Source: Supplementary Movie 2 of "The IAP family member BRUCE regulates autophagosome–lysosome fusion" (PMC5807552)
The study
The authors ask whether BRUCE (Birc6), a large inhibitor-of-apoptosis protein with ubiquitin-conjugating activity, has a role in starvation-induced autophagy in mammalian cells. They compare mouse embryonic fibroblasts (MEFs) with and without BRUCE.

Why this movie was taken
It follows Syntaxin 17 (STX17) in living cells lacking BRUCE. Bruce-/- MEFs stably expressing GFP-STX17 were starved and imaged live. A companion movie shows wild-type MEFs. Green is GFP-STX17, the only channel; the paper uses STX17 as a marker of mature autophagosomes, the vesicles that go on to fuse with lysosomes. Single panel, 90 frames. Frame interval, total duration, time since the start of starvation and scale are not given, and there is no printed clock or scale bar. Whether overall brightness is affected by photobleaching is not stated.

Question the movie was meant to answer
In starved cells without BRUCE, where is GFP-STX17 found, and how do any structures carrying it behave over time?

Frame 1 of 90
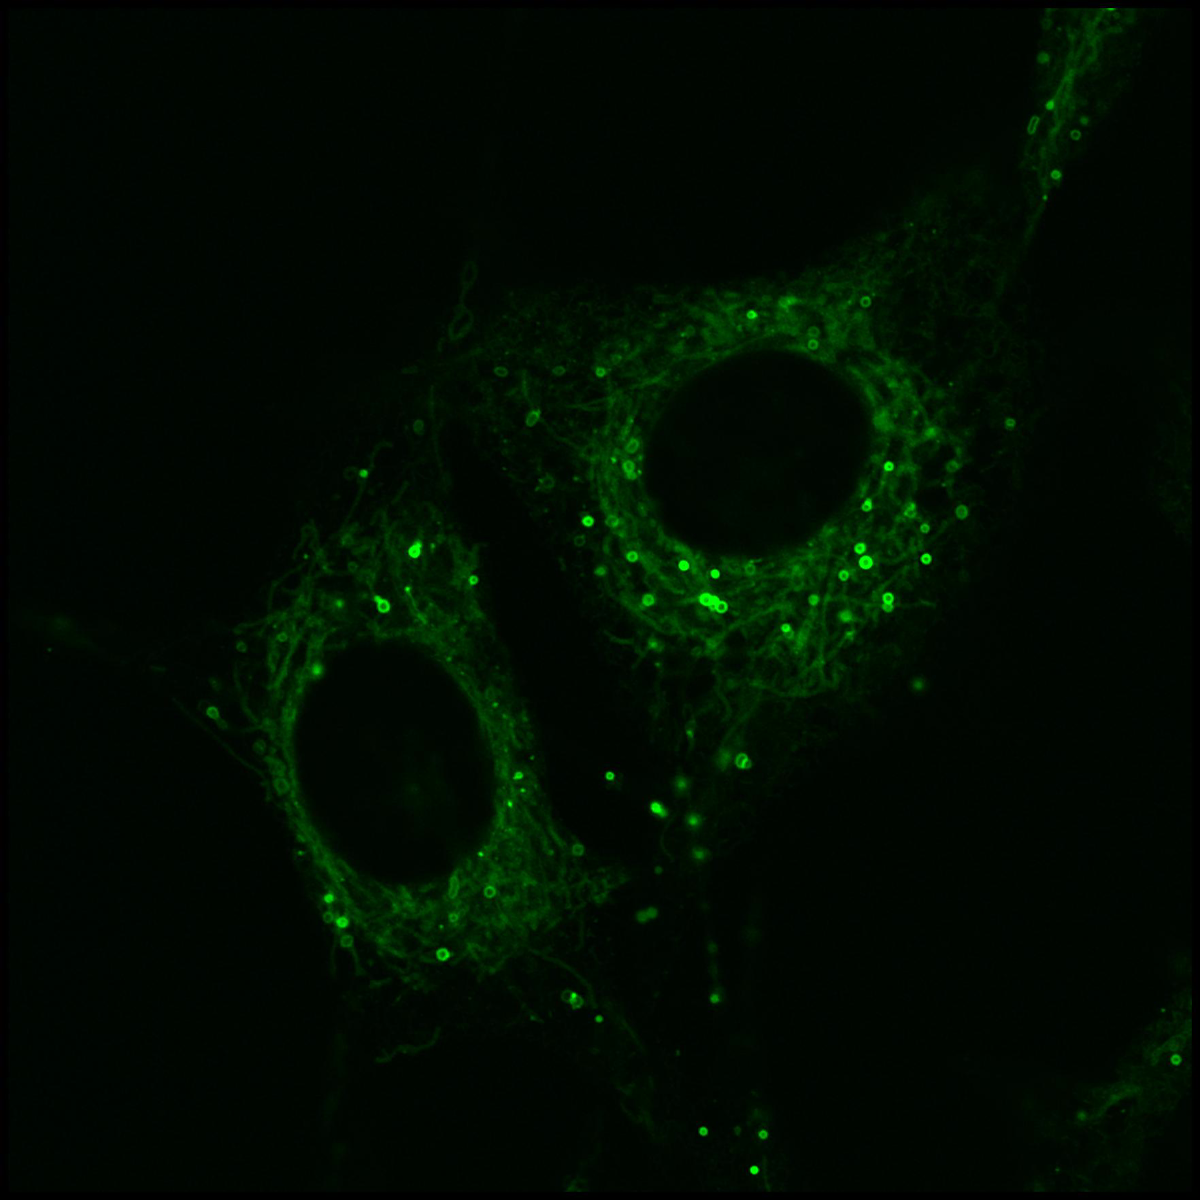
These fibroblasts, identified as lacking BRUCE, have been starved, a condition that makes cells wrap portions of cytoplasm in double-membraned autophagosomes for recycling. From other work, STX17 is a SNARE with a hairpin membrane anchor. It joins autophagosomes around the time they close, then pairs with SNAP29 and lysosomal VAMP8 to drive fusion. It leaves as the autolysosome matures and the inner membrane breaks down, so a STX17 ring is normally a passing stage. The movie probes whether that stage still ends without BRUCE.

Already, GFP-STX17 is split between two pools. A dimmer pool lies on a threadlike network around the unlabelled nuclei, probably mitochondria with some ER, both known reservoirs of STX17. A brighter pool marks dozens of round structures, crowded near the nucleus and scattered into the cell extensions. Many are hollow rings, as expected when the protein sits on the limiting membrane of a vesicle, and several touch in pairs or short clusters. STX17 recruitment therefore works in these cells. The solid spots may be smaller or out-of-focus vesicles. Some larger, paler, elongated loops could instead be curled mitochondria. One frame cannot separate blocked fusion from brisk production; that depends on how long the rings persist, and lysosomes are unlabelled.

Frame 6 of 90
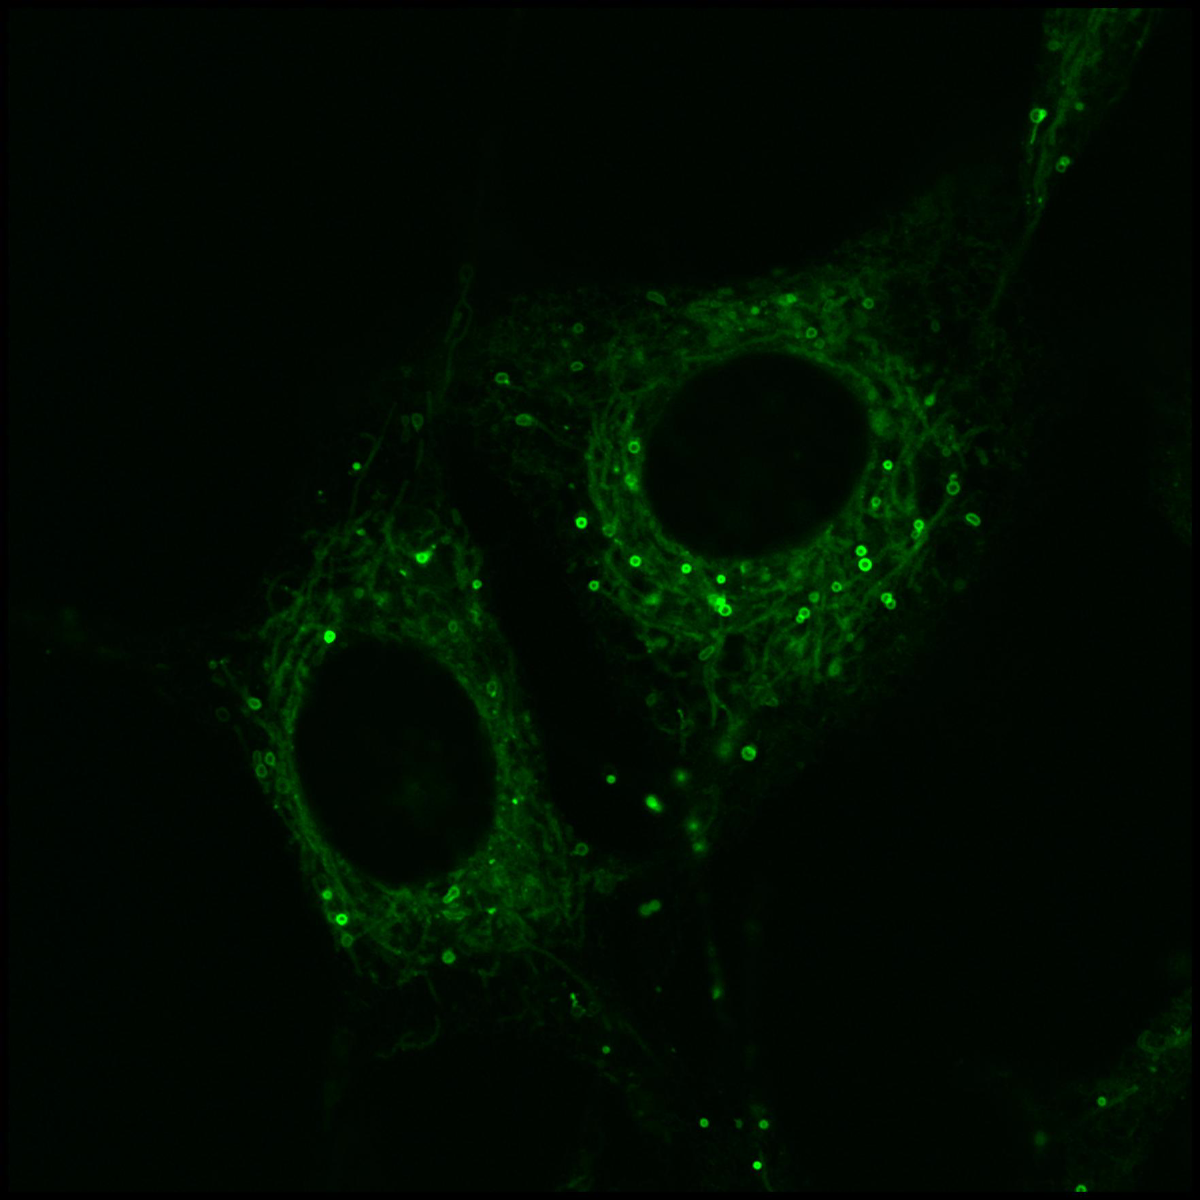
The bright autophagosomes hold on to their STX17 through this interval. The tight cluster beneath the upper cell's nucleus, the touching pair beside it and the ring at that cell's inner edge can all be followed, still strongly labelled and only slightly displaced. Other rings shift among the filaments, especially at the cell's outer flank, so the vesicles are not uniformly immobile; motors probably carry some, while others may be tethered or crowded. Persistence fits delayed completion of fusion, but five unspecified intervals may simply be shorter than the normal STX17 stage.

Below that nucleus, a ring that first looked divided or doubled becomes a single round outline. Two vesicles may have merged, or one may have turned or left the focal plane.

Several paler rings, toward the other cell and in the upper extension, now end in a thin tail. That strengthens the idea that some loops are curled mitochondria, although an autophagosome lying against a filament would look similar. The threadlike pool keeps reshaping, so these cells remain active.

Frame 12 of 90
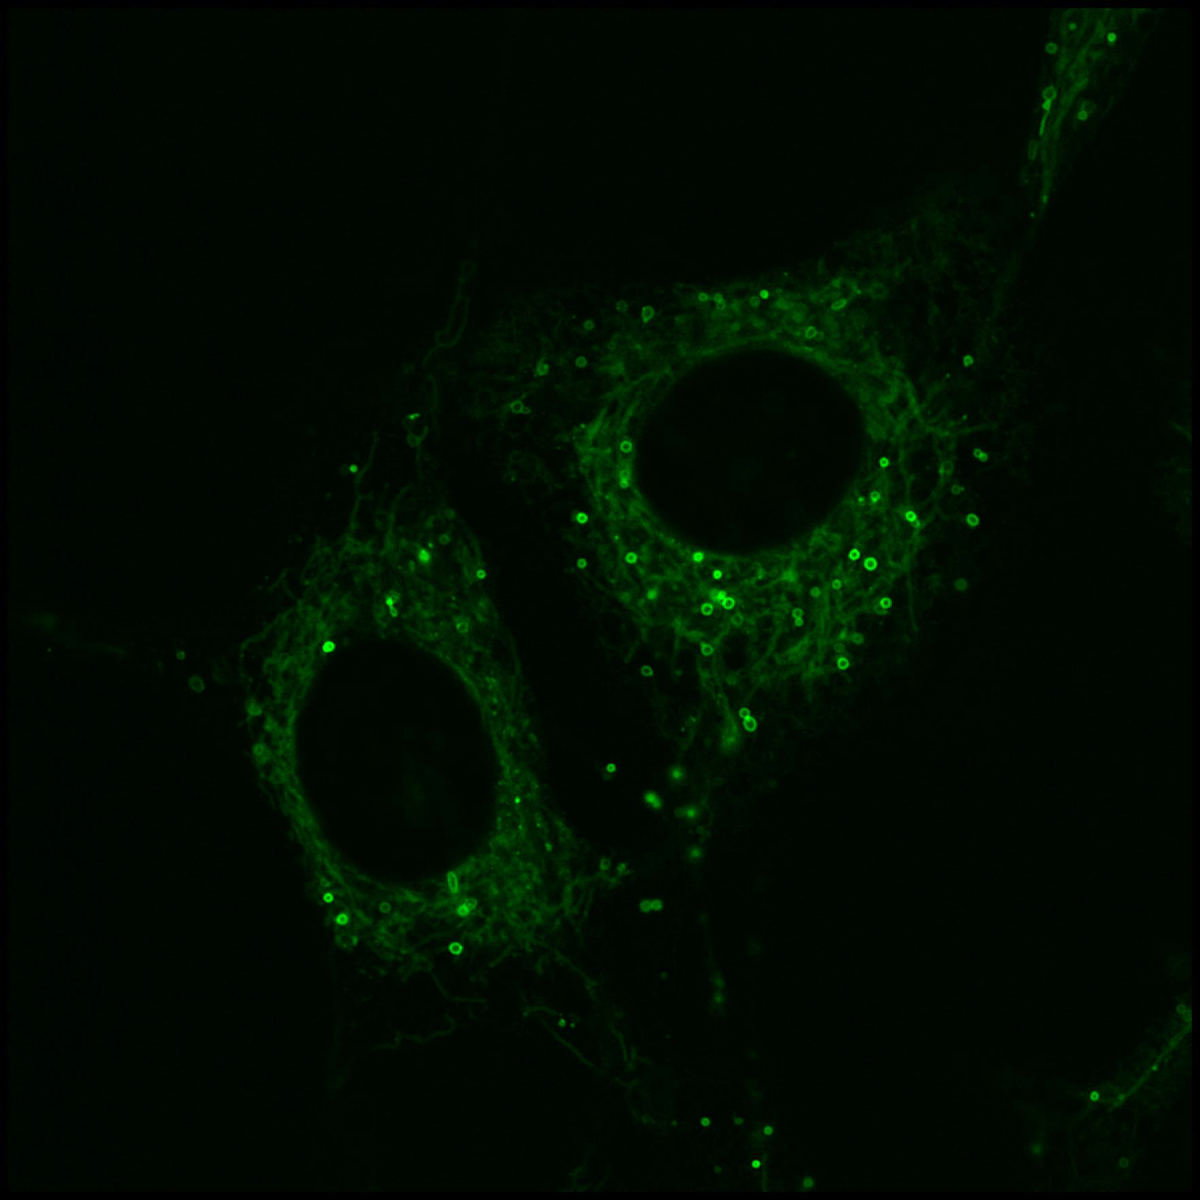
The vesicles keep their STX17 for another six intervals, and contact between them is not leading to visible merging. Beneath the upper cell's nucleus, the compact cluster loosens into two distinct rings beside a bright spot, and the neighbouring touching pair moves slightly apart, with both rings intact. These vesicles were probably only docked or crowded together. The ring farther below that nucleus becomes a clear doublet again around frame 9, then travels toward the nucleus as a unit. This weakens my earlier suggestion of a merger; overlap or rotation fits better.

Two further rings become distinct. Below the cluster, a small oval loop lying against a filament at frame 6 is a round, brighter ring in the same place by frame 9. It may have rounded up and gained STX17, as expected of an autophagosome that has just closed, or a flattened vesicle may have turned face-on. At the network's lower edge, a hazy spot sharpens into a ring from about frame 7, by recruitment or by rising into focus. Few lasting losses are evident among the bright rings, including those along the nuclear edge. That remains compatible with slow STX17 release, but without a time scale or the wild-type movie it does not demonstrate a fusion block.

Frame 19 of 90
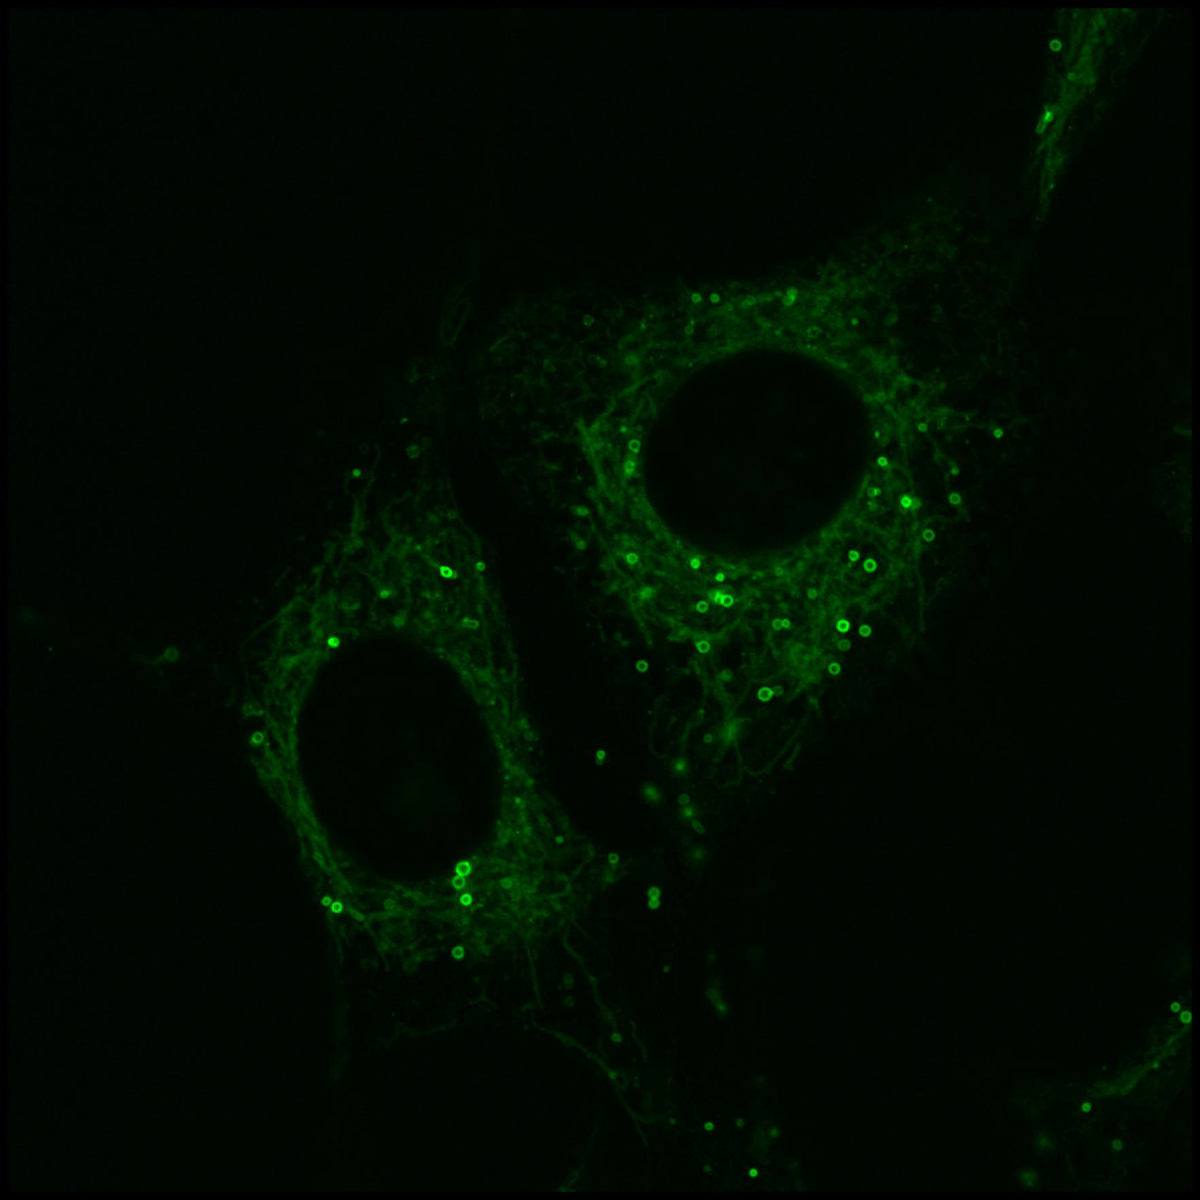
The BRUCE-deficient cells still keep STX17 on most of their traceable autophagosomes, although individual vesicles are gaining or losing signal. Beneath the upper cell's nucleus, the compact cluster, the neighbouring pair and the rings along the nuclear edge remain labelled. The farther doublet swings around as it moves; both rings stay separate, although one fades, again favouring rotation or focus over merger.

In the lower cell, a pale elongated loop at the base of the nucleus gives way around frames 15 to 17 to a bright ring with a smaller one touching it. The loop looked rounder at frame 10 and elongated again at 12, so a flattened organelle or a pair turning in place may explain it better than rounding-up; new arrivals are also possible. On the upper cell's outer flank, a bright vesicle overlapping a paler one at frame 16 appears to step away from it between frames 17 and 18, leaving the pale ring behind. That suggests transport rather than new recruitment.

Two rings on that cell's inner flank dim after frame 15, the upper of them to a haze, possible STX17 release, though focal drift fits at least as well. Threadlike tubules extend from the upper cell's lower tip and then bend, so the reservoir network remains dynamic.

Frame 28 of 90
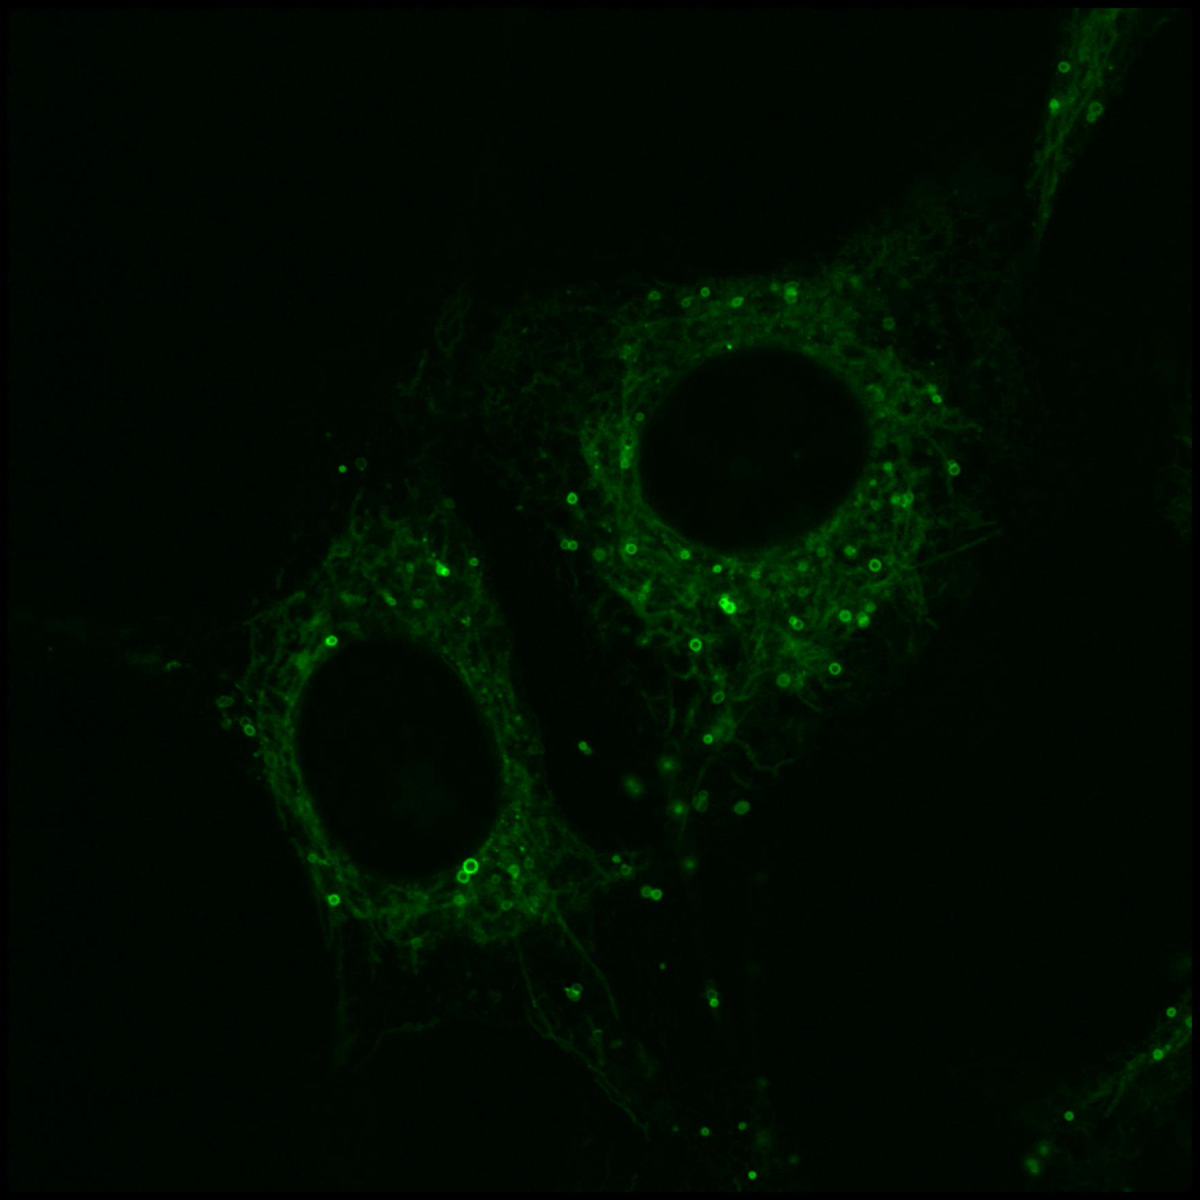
Contact between STX17-positive vesicles still does not lead to fusion with each other in these cells. At the base of the lower cell's nucleus, the large ring and its smaller partner pivot around one another, lying side by side near frame 25, yet keep separate outlines and similar sizes. A doublet between the two cells also turns without merging. Such pairs are probably tethered, or held on the same cytoskeletal track.

STX17 persists on the compact cluster and several neighbouring rings beneath the upper cell's nucleus, but visibility fluctuates elsewhere. A third vesicle touching the lower cell's pair dims at frames 22 to 25, is bright again at 26 and 27, then dims once more, and the inner-flank ring that dimmed after frame 15 is bright again from frame 20. Vesicles evidently move in and out of the focal plane, so a brief dimming is not evidence of STX17 release. Two losses last: an isolated ring beneath the lower pair is gone by frame 24, and one low on the upper cell's inner flank blurs at 24 and is gone by 26. Release or a change of depth could explain both, so fusion cannot be called wholly blocked.

At the upper cell's lower tip, a tubule extends and bends, and pale oval bodies appear nearby from frame 25, perhaps mitochondrial fragments.

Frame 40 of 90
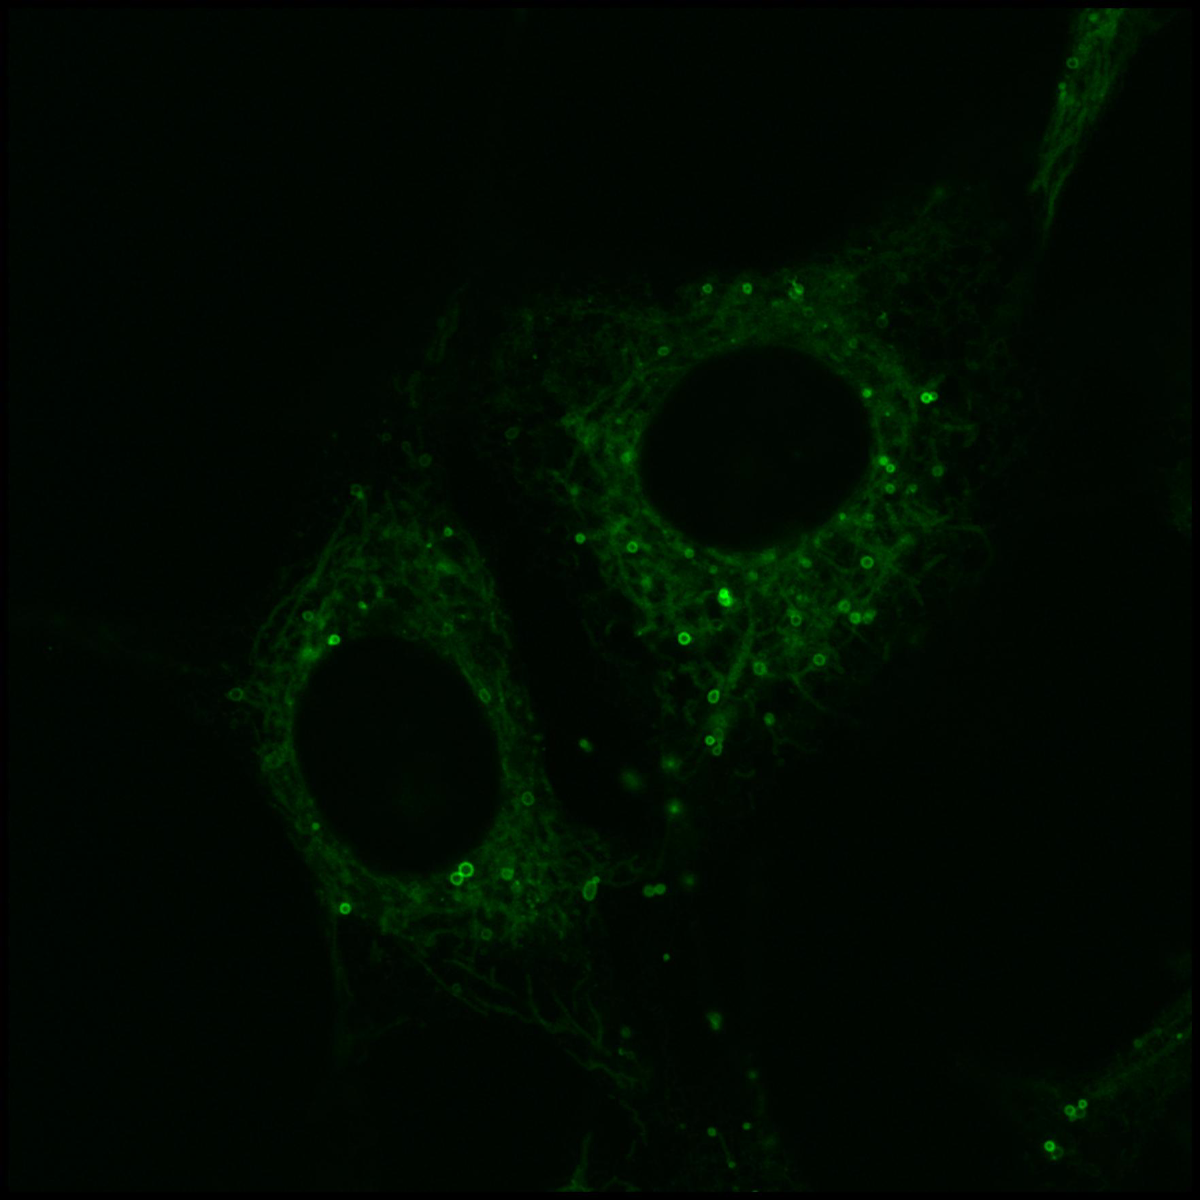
Most traceable vesicles keep their STX17 through this interval, and the clearest dimmings look more like vesicles leaving focus than like release. The bright ring on the upper cell's inner flank stays labelled through frame 37, then softens into a faint haze in the same place by 39 to 40, while a ring just below it stays sharp. A bright cluster near the lower cell's top also dims from about frame 33 and spreads into a blur by 39. Loss of STX17 from a vesicle still in focus should pale a sharp outline, so these blurs favour a change of depth, although release is not excluded.

By contrast, the compact cluster beneath the upper nucleus and the lower cell's touching pair persist as separate structures. One pale ring toward the upper cell's lower tip brightens in place from about frame 34, perhaps recruiting more STX17 or moving into focus.

The pale bodies beyond that tip move back toward the cell body after frame 32, probably carried by motors, and by frame 40 two pale rings lie against a small bright one at the tip. My earlier mitochondrial-fragment reading is therefore less secure, since they could be autophagosomes, though a labelled mitochondrial membrane can also look hollow.

